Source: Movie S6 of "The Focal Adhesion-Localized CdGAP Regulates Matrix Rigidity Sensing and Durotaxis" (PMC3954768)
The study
The authors grow human U2OS osteosarcoma cells on fibronectin-coated PDMS gels that are soft (about 1 kPa) or hard (about 1 MPa). They test whether cdGAP, a GTPase activating protein for Rac1 and Cdc42 found at focal adhesions, has a role in how cells respond to the stiffness of their substrate.

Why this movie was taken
It is the control siRNA, hard-substrate condition in a set of four (control or cdGAP siRNA, soft or hard PDMS) used to follow focal adhesion dynamics. Cells stably express vinculin-YFP, a focal adhesion marker, shown here in greyscale as a single panel. Cells were re-plated overnight on PDMS-coated glass-bottom dishes, then imaged live at 37°C on a confocal microscope with a 63x oil objective. One image was taken every 2 min; 46 frames cover about 90 min. No clock or scale bar is visible in the frames supplied.

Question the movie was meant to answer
How do vinculin-marked adhesions behave over time in control cells on a hard substrate, including their size, where they lie and how long each one lasts?

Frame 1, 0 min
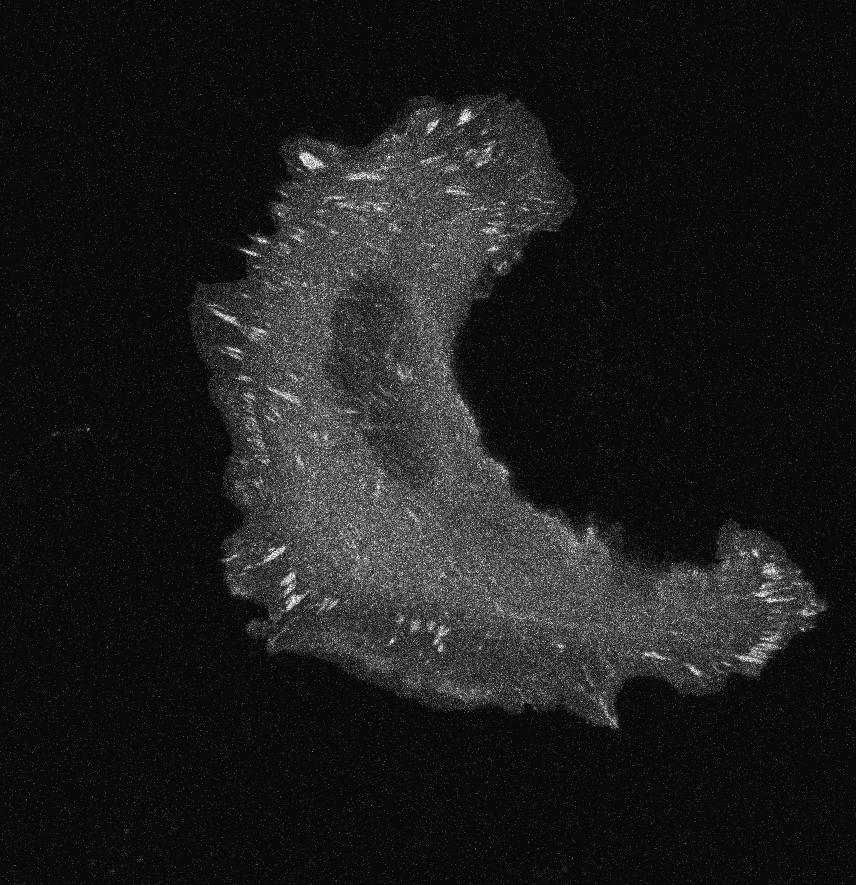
A U2OS cell grips the fibronectin-coated gel through focal adhesions, where integrins bound to fibronectin connect to contractile actomyosin via talin and vinculin. In other work, pulling on talin exposes vinculin-binding sites (PMC7305319), and recruited vinculin strengthens the link to actin. A hard gel resists that pull, so adhesions are expected to mature and elongate along the line of force. Rac1 and Cdc42 drive protrusion and new adhesion formation, and cdGAP, which switches both off, is still present in this control cell. The movie therefore sets the baseline for adhesion size, position and lifetime.

The cell is already well spread and crescent-shaped. Much of its vinculin-YFP is an unbound cytoplasmic pool, largely excluded from the elongated nucleus, while the bright patches are vinculin concentrated in adhesions. Elongated adhesions cluster in both end lobes and along the convex margin, many pointing inward as if aligned with tension. The concave edge holds few. Beside the nucleus it is smooth, so it is probably a contractile arc suspended between anchored ends, but toward the right lobe it carries bright, irregular crests, probably ruffles of folded membrane rather than adhesions. Along the lower flank, a broad, thin lamella extends beyond a group of short adhesions, suggesting recent protrusion past older anchorage. One frame cannot show the direction of travel or which adhesions are growing or dissolving.

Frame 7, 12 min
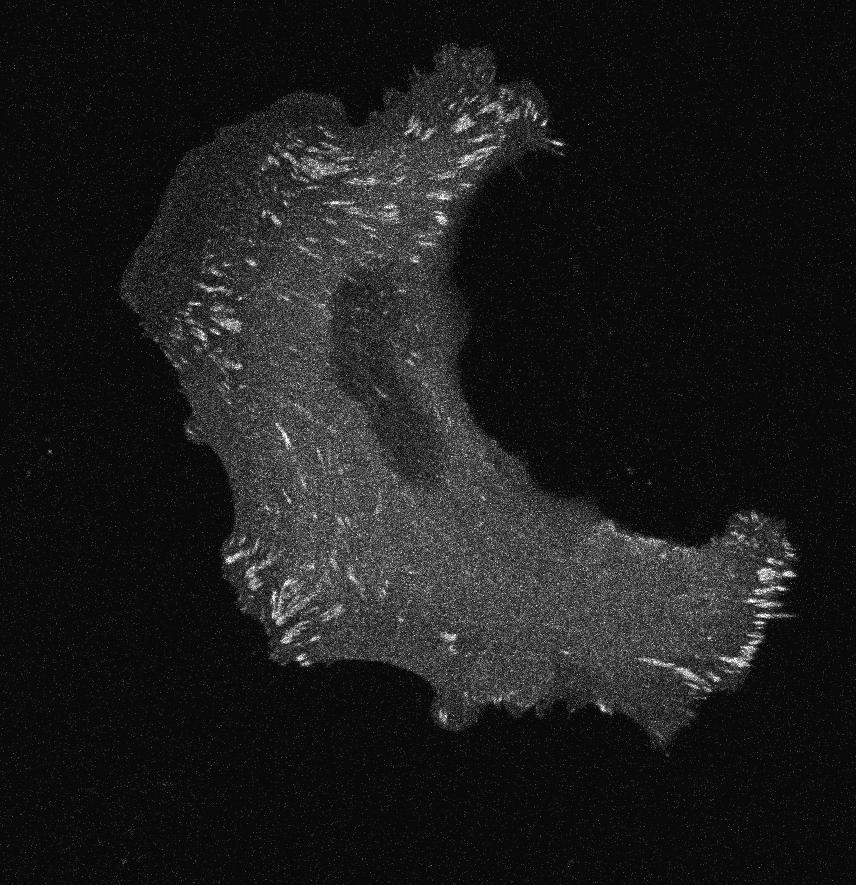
The cell is spreading, enlarging its footprint by about 14% in the first 6 min and then holding that area while it exchanges one protruding sector for another. From about 2 min the ragged convex margin fills in as a smooth, thin lamellipodium, probably Rac1-driven actin assembly. Its lower half, along the left flank, falls back between about 6 and 10 min, while the upper shoulder is still advancing at 12 min. Its outer rim lacks visible vinculin adhesions. Small new ones accumulate behind it from about 8 min, while the large shoulder adhesion persists, though broader and more broken up. Ruffles on the concave edge near the right lobe come and go within minutes and leave no adhesions.

The lower-flank lamella fails: most of its short adhesions fade and its edge collapses between about 6 and 8 min into a concave arc pinned at the lower corner. Adhesions at that corner had roughly doubled in area by 6 min, before the collapse, and then hold, so they offer a ready anchor rather than a visible response to the arc's load. Protrusion meanwhile appears farther along the flank, then shrinks. The upper lobe's inner edge also retracts, leaving bright adhesions beside it. The nucleus barely moves, so this is mainly edge remodelling rather than net migration.

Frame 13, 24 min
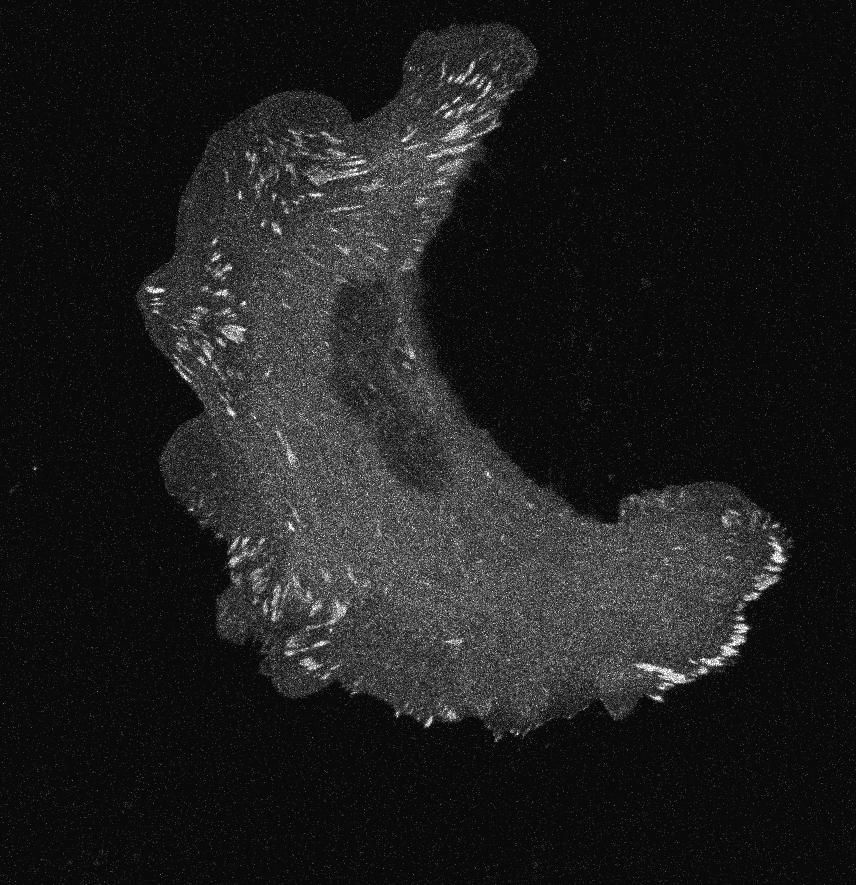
The cell is still cycling each edge sector between protrusion and withdrawal, at nearly constant area, while its mature adhesions outlast these swings. The broad upper convex lamellipodium, with few adhesions in its outer zone, collapses mainly between 14 and 18 min. Its edge falls back toward the adhesions behind it, then fresh lamella spreads from the upper shoulder and partly refills the gap by 24 min. From about 14 min a rounded protrusion starts near the lower-left corner and travels up the left flank with retraction behind it, so protrusion is spreading sideways along the edge, possibly as a wave of actin assembly. The lower-flank arc reverses too: rounded protrusions fill it in by about 18 min, and small adhesions now line the new margin, probably recruited by renewed actin assembly.

The right lobe's outer rim draws in by about one adhesion length, mainly between 12 and 18 min, yet its adhesions remain as a dense, thick row that shifts inward with it. That suggests sliding, or disassembly at their outer ends with growth at the inner ends, under tension; its long lower adhesion lasts the full 12 min. New lamella opens on the lobe's inner side at 22–24 min. The upper lobe narrows and lengthens, losing its side tip, as the concave edge moves closer to the nearly stationary nucleus, consistent with a contractile arc.

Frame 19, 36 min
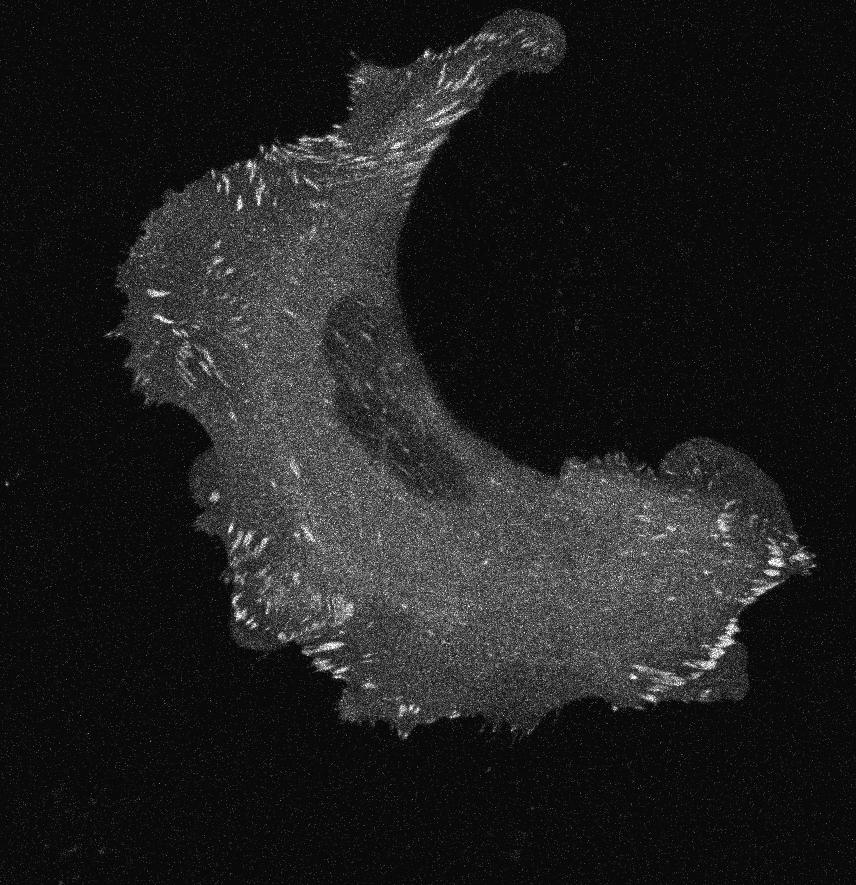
The cell is shifting its protrusion along the convex margin while turning over some older adhesions. The upper lamella withdraws mainly between 26 and 30 min and stops close to the adhesions behind it. Those adhesions become the margin because the edge falls back to them; their number and total area hardly change, so they may bear more tension but do not visibly grow. Meanwhile the protrusion climbing the left flank reaches and merges with the left shoulder, which advances until about 32 min, then its smooth rim turns ragged and spiky, suggesting protrusion has stalled. The shoulder's outermost adhesion barely moves as membrane passes it, as expected if it is held by the gel. The broad patch behind it breaks up and loses over a third of its adhesion area by 36 min, qualifying the earlier idea that mature adhesions simply outlast edge cycles.

Behind the travelling protrusion, the flank is left as a notch. The concave edge bows inward and smooths as faint adhesions beside the nucleus disappear, while the upper lobe elongates, with adhesions along its axis, consistent with contraction. On the right lobe, fresh lamella passes the persistent adhesion row at both ends, and its long lower adhesion thins but persists among shorter streaks. From about 30 min the nucleus begins to edge toward the right lobe.

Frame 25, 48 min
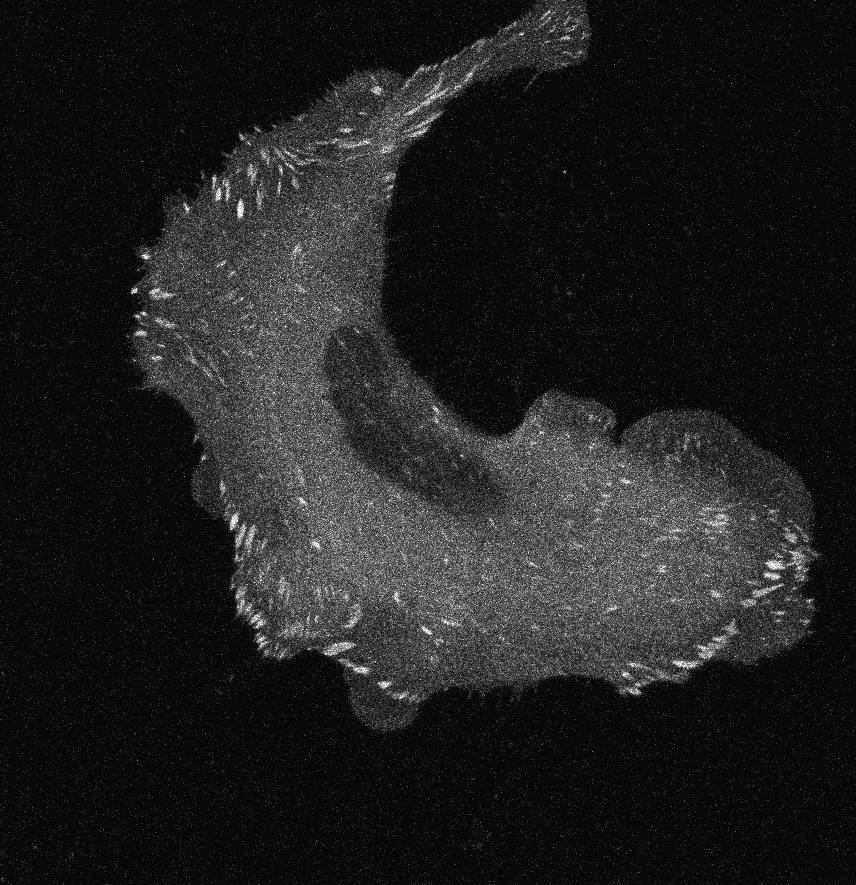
The cell is shifting its protrusion toward the right lobe, where new lamella advances past adhesions that stay put. The lobe's inner lamella collapses to a spiky rim by about 42 min, then re-extends. On its outer side, lamella fills the gap in the adhesion row from 38 min while the lower corner withdraws. The upper row holds its position and its lower end slides only slightly; by 48 min small adhesions dot the new outer zone, consistent with renewed actin assembly seeding contacts. Rounded protrusions also grow from the concave edge, so that edge is not purely a contractile arc.

A second protrusion travels up the left flank until about 44 min. The left shoulder draws back, leaving a marginal adhesion row; its long-lived adhesion has scarcely moved, so this anchor outlasts another edge cycle. Along the upper margin, lamella spreads toward the narrowing upper lobe, overtaking the dense row. The lower-left corner's brief protrusion collapses onto an adhesion row that recovers from a mid-protrusion dip but is no larger than at 36 min, so retraction here does not clearly reinforce it.

The nucleus slides toward the right lobe by roughly a sixth of its own length while these adhesions stay nearly in place, so the cell is now relocating its contents as well as remodelling its edge.

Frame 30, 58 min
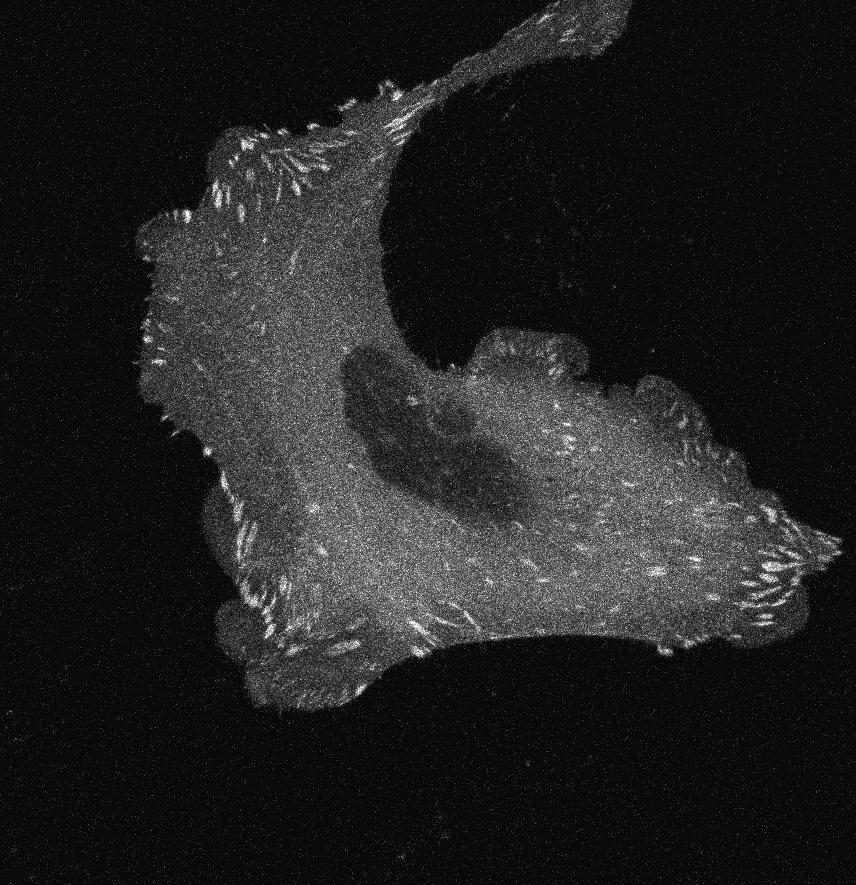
The cell is redistributing its anchorage as the underside of the right lobe contracts. Its spiky lower edge smooths from about 52 min into a taut concave arc that moves inward. Adhesions at the arc's inner end lengthen obliquely, while the lower half of the old right-lobe row slides inward, thins and is largely lost. The row's upper anchors persist, so one row is not a single unit that lives or dies together, and the load is probably shifting onto the survivors. The lobe's lamella surges past its outer tip until about 54 min, then collapses to a point where those surviving, elongated adhesions converge. Small adhesions appear in the scalloped protrusions on its inner side.

The lower-left protrusion advances mainly between 50 and 54 min, then gains small adhesions by 58 min. Another protrusion climbs the left flank to the shoulder. Upper-margin lamella withdraws to its adhesions early on; the left shoulder's bright cluster largely fades, as do many adhesions along the thin upper lobe.

The nucleus broadens and shifts farther toward the right lobe, supporting modest translocation. A rounded vinculin-poor area beside it could be a nuclear lobe or a vacuole.

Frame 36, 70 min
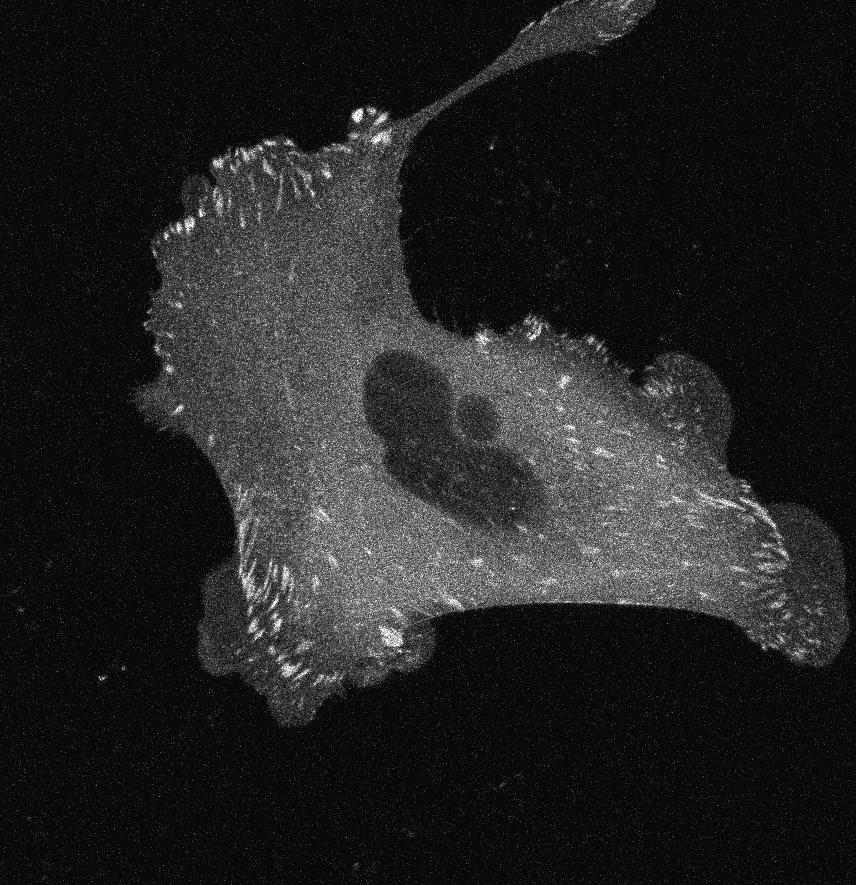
The cell is narrowing its link to the upper lobe and moving the load onto fewer anchors. The lobe's neck thins to a strand while its far pad stays attached; adhesions at its base condense into a bright marginal cluster, mainly after 64 min, probably resisting the strand's tension.

The right lobe's pointed tip withdraws by about 64 min, leaving a marginal adhesion row. Lamella from its lower corner then sweeps past that row, and small adhesions dot its lower part by 70 min. The underside arc stays smooth and taut, but its oblique inner adhesions shrink after 66 min as a compact patch brightens in a new protrusion beside them.

Along the left flank, protrusion travels toward the shoulder, then collapses into spikes, leaving a concave arc, consistent with a lateral wave of actin assembly. The concave-edge protrusions nearest the nucleus also retract onto bright adhesions.

The rounded body beside the nucleus is now sharply separate, perhaps a micronucleus, lobe or vacuole; a focus shift may contribute.

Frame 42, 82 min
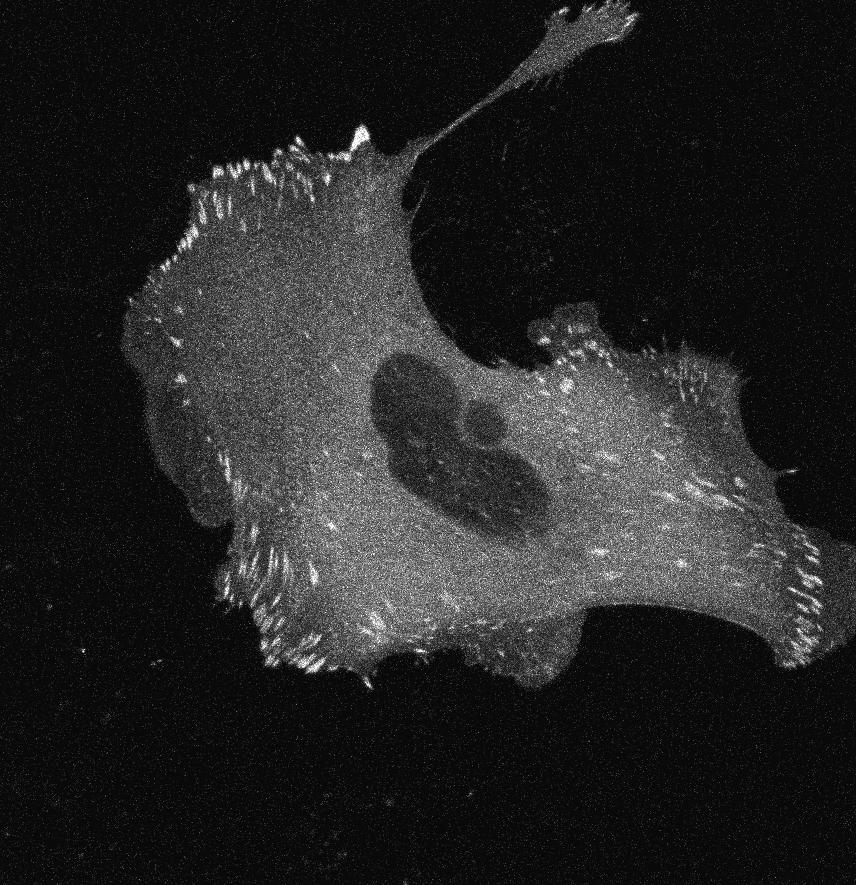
The cell is moving its right-hand anchorage outward one step: lamella advances, small contacts form beneath it, and some mature. The small adhesions beyond the right lobe's old row become a thick, elongated marginal row by about 78 min, while the older curved row breaks into streaks; fresh lamella then passes the new row. Between this corner and the lobe's inner side, a broad sheet fills in by 76 min, then collapses into a concave edge with a thin spike, probably because it was poorly anchored.

Along the underside, protrusion travels toward the right lobe, leaving short adhesions near the former arc as the compact patch disperses, another sign of laterally spreading actin assembly. The lower-left lamella withdraws onto dense adhesions, while new lamella refills the left flank from about 78 min.

The upper strand thins and its far pad draws back slightly, while the base cluster condenses into a bright wedge, consistent with sustained tension. The nucleus hardly moves, and its rounded neighbour persists, making a brief focus effect less likely.

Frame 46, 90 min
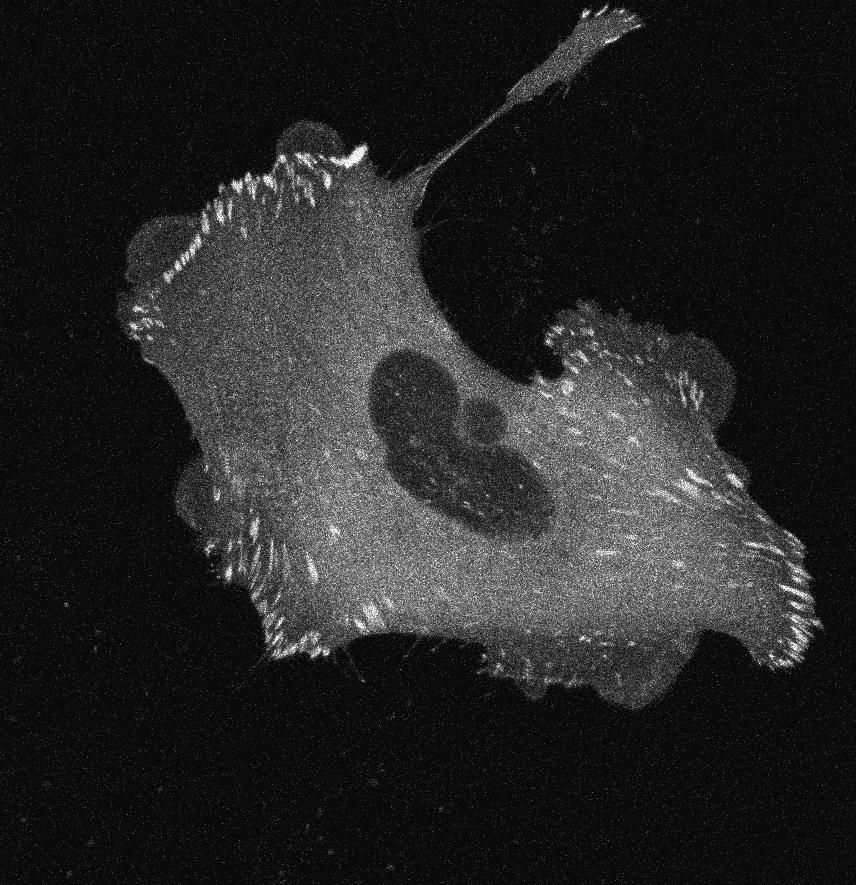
The cell ends the movie still alternating lateral protrusion with retraction onto established anchors. The lamella beyond the right lobe's thick row withdraws mainly between 84 and 88 min. The row stays nearly in place as its adhesions become longer and denser, probably because it now carries the edge's tension. A small bulge at the lower corner comes and goes.

On the lobe's inner side, a rounded lamella travels around the corner from 86 min and passes adhesions that hold position. The underside protrusion likewise keeps moving toward the lobe, with short adhesions along its base and trailing rim, again fitting a spreading wave of actin assembly. The left-flank lamella collapses into a concave arc as the shoulder's adhesions brighten; new rounded protrusions emerge beyond the upper and shoulder rows.

The strand still holds, while its bright base wedge reorients along the margin. The nucleus stays put. This control cell therefore keeps large, mainly peripheral adhesions through several edge cycles, though even these eventually turn over.

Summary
Focal adhesions tie this cell's contractile actin to the gel, while its edge cycles between protrusion and retraction. Lamella, probably built by Rac1-driven actin assembly, advances with few vinculin adhesions in its outer zone. Small adhesions may then form beneath it. When a sector collapses, the edge commonly falls back to an adhesion row; some rows then lengthen and brighten, but others do not.

The footprint grows about 14% in the first 6 min, then changes little, so later gains and losses of edge nearly balance. From 0 to 36 min, cycling is strongest along the convex margin and lower flank, as the upper lobe narrows. By 48 min, protrusion favours the right lobe, passing an established row. From about 52 min, the lobe's underside tightens into an arc and the lower part of that row disappears. By 70 min, the upper lobe is a strand with an attached far pad. Between 70 and 90 min, the right lobe builds a new outer row. The nucleus slides toward that lobe from about 30 to 60 min, by roughly a third of its length, then nearly stops. Over the movie the crescent becomes broader and more angular.

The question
The movie answers it partly. Large, elongated adhesions lie mainly in marginal rows and at corners; smaller ones lie under the right lobe and new lamella, with few beneath the central cell body (24, 48, 70 and 90 min). Many move little while the edge sweeps past, but peripheral adhesions also creep inward: the right row shifts by about one adhesion length at 12–18 min, and upper and lower-left groups drift toward the cell centre over 36–90 min. Lifetimes vary. Some small adhesions fade within minutes, whereas one left-shoulder adhesion can be followed for about 40 min (roughly 20–60 min) and one in the right-lobe row for about 50 min (roughly 18–70 min). Elsewhere, adhesions followed in time-lapse averaged 55 min (PMC6639384), so these are not exceptional. Merging and splitting prevent a full lifetime distribution here, there is no scale for absolute size, and overall vinculin-YFP signal rises by about 40% after 10 min, so raw brightness should not be compared across the movie. Stiffness or cdGAP effects need the other three conditions and more cells.

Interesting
1. Protrusions travel sideways. About five climb the left flank from the lower corner toward the shoulder between 14 and 82 min, and another runs along the underside toward the right lobe from 70 to 90 min. This could be a lateral actin wave spread by Rac1/Cdc42 feedback. I am confident of the movement, not the cause. Imaging actin with a Rac1 biosensor, then locally inhibiting Rac1 or Arp2/3, would test it.

2. Retraction often stops at adhesion rows, but reinforcement is inconsistent. The outer right row lengthens and brightens as the edge falls back (84–90 min), though most of its growth came earlier, beneath lamella; the upper row does not enlarge (24–36 min), and the lower-left corner's adhesions grow before its flank collapses (by 6 min). Rows may act as mechanical stops without always growing under load. In other cells, adhesion size and vinculin tension can rise together or oppositely (PMC4491829), so size alone does not report force. I am moderately confident that rows stop the edge. Traction-force imaging with a vinculin tension sensor, plus laser ablation of selected adhesions, would test it.

3. The nucleus changes from narrow to broad and indented, with a rounded body beside it that is about as vinculin-poor as the nucleus (48 versus 70 and 90 min). Shape change may follow relief of lateral compression as the cell widens; the body could be a micronucleus, lobe or vacuole. I have low confidence in either explanation, and focus may affect the apparent shape. DNA and lamin labels in z-stacks would identify the body; myosin inhibition would test the role of contractility.

